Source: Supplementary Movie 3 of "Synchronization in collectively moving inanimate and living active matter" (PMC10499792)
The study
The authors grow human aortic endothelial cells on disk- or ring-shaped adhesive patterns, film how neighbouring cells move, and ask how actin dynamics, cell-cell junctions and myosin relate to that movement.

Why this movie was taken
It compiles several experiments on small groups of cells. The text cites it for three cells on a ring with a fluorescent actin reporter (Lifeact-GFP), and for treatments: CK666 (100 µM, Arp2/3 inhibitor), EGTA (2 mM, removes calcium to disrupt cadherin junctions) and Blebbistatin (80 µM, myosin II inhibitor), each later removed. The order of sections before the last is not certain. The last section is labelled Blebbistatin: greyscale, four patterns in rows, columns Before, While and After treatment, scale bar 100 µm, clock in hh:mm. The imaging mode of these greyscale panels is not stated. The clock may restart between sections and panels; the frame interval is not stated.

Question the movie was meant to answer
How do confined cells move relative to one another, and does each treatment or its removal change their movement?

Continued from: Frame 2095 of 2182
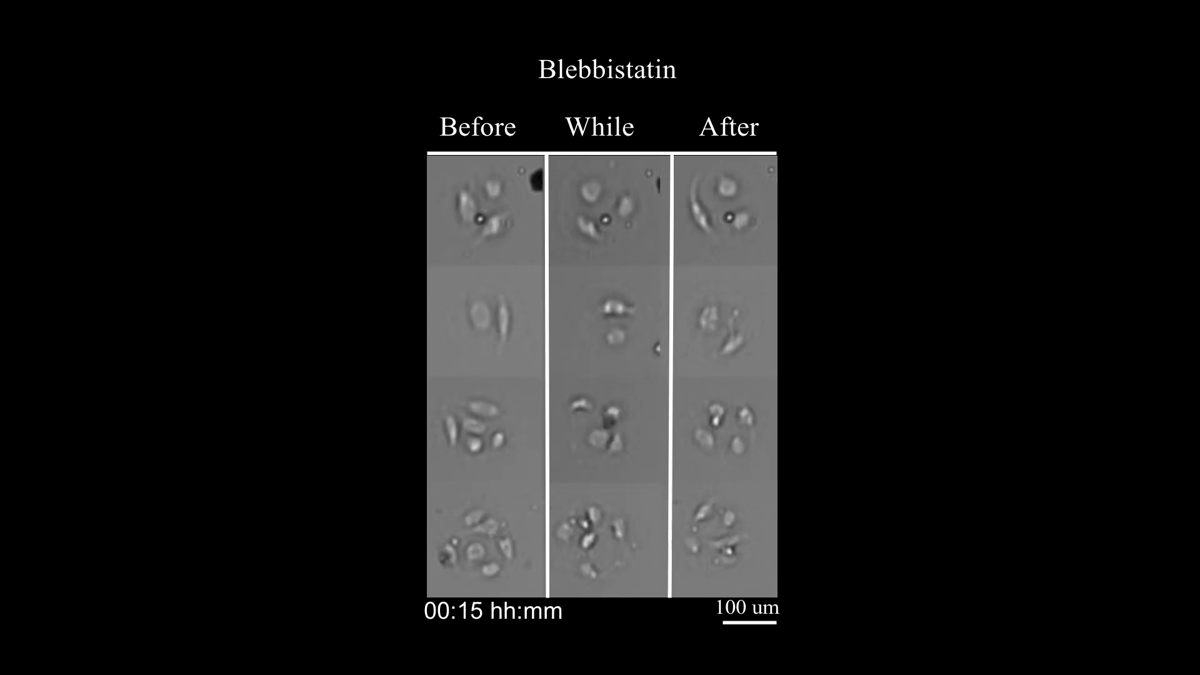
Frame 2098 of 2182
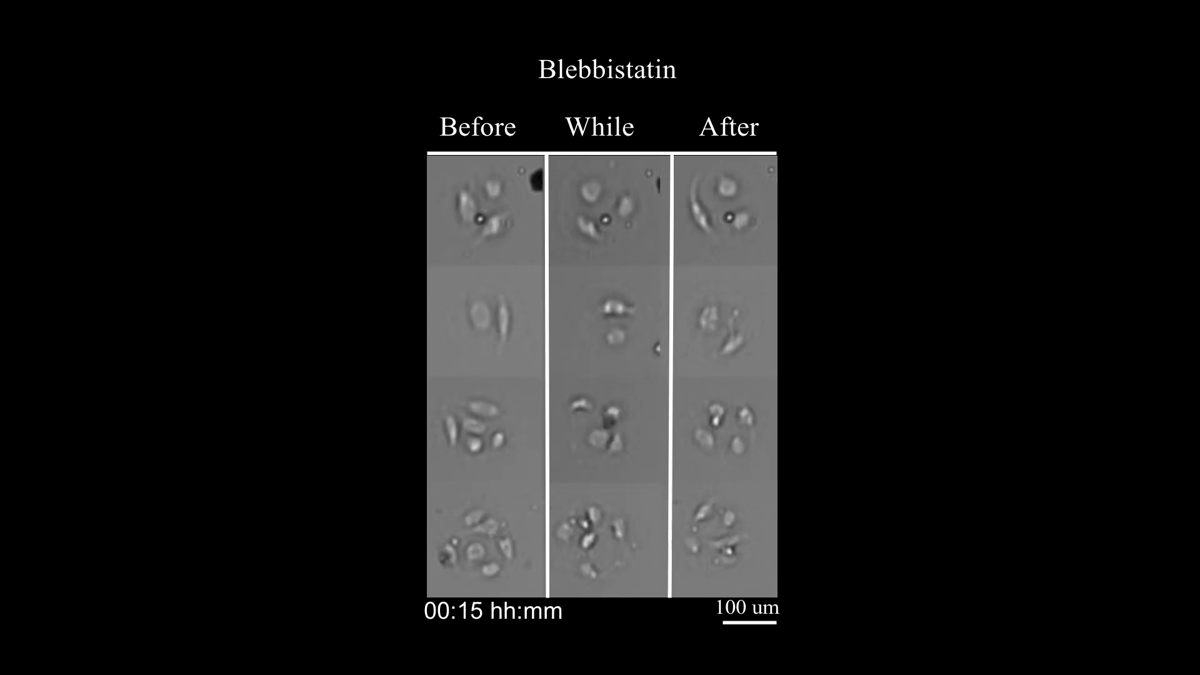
The endothelial cells have not visibly moved or changed shape in any period: the clock still reads 00:15, so no biological time has passed. This stillness therefore cannot be taken as an effect of Blebbistatin, and it also holds in the untreated and washed-out groups.

The frame does sharpen the starting point. The first pattern holds three cells and the second two in all three periods, so in these groups any loss of coordination would not simply reflect losing a neighbour. The third appears to drop from five bodies to four under the drug and stays at four, though overlap could hide one, so a change there could come from extra room as well as from weaker contraction. Whether cells without myosin II pull still travel together remains open.

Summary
Human aortic endothelial cells on confined patterns move through protrusion, retraction and contact with neighbours. In the three-cell Lifeact-GFP ring, protrusions first opposed one another (00:08–02:32). The lower cell's opposing tip withdrew at 03:20–03:52 as its neighbour advanced, and by about 04:16 the cells were taking up a shared counterclockwise direction that lasted about 11 hours and carried them a little over half a turn. One contact gaped almost fully open at 06:48 and was bridged by 06:56; from 09:12 contacts stretched into strands that followers partly or wholly refilled. By 15:20 one cell lagged behind a compacted, actin-rich rear. Actin arcs recurred without reversing the group.

Untreated groups on the other patterns rotated too. CK666 roughly halved cell speed and removed most of the common rotation. EGTA left cells moving but abolished rotation in one group, weakened it in another and spared a third. Blebbistatin brought cells almost to a standstill. Rotation was present in every group after washout. The molecular roles in the ring remain inferences, since only F-actin was labelled there.

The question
The movie answers most of it. Three confined cells change from opposed protrusions to lasting shared rotation (frames 1024–1411), though none completed a lap; an earlier ring (frames 129–825) circulates the other way, so neither direction is obligatory.

CK666 (frames 1533–1729): all four groups rotated clockwise before, with average common drift of about 30–49 µm per hour, at most 14 under the drug, and 17–28 after washout. EGTA (frames 1853–1965): drift was 23–30 µm per hour before; in the drug it was near zero, 13 and 30 in the three groups; it was 17–24 after. Blebbistatin (frames 2097–2181): drift was 11–20 µm per hour before, 4 or less in the drug, and 9–20 after. Cell speed fell from about 20–25 to 6–10 µm per hour, so contraction appears necessary for movement here. Recovery is clear in all eleven groups, though often slower than at the start. No vehicle control is shown, and each panel set is small.

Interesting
Junctions may align movement without powering it. EGTA spared speed but split the groups in how well they rotated, whereas CK666 and Blebbistatin cut speed itself. I am fairly sure of the contrast and unsure of the cause, because calcium removal was not shown to open every contact. VE-cadherin imaging during EGTA should show whether the group that kept rotating kept its junctions.

Groups may keep a preferred direction. In all eleven, rotation after washout ran the same way as before, clockwise in ten and counterclockwise in the two-cell Blebbistatin group. Endothelial cells have a clockwise bias on ring patterns in other work [PMC6527183], but memory in the surviving shape is also possible. I am sure of the directions as viewed and unsure of the reason. Reseeding many two-cell patterns and imaging them through repeated Blebbistatin washouts would separate the two.

Bright actin may be a poor guide to movement. Mid-cell arcs left direction unchanged, a rear kept retracting when its focus briefly dispersed (07:44, 09:04), and the densest rear belonged to the lagging cell (15:20), which may contract while still anchored. I am fairly sure of the mismatch in this ring. Imaging actin with myosin light chain and paxillin, alongside traction forces, would test this.

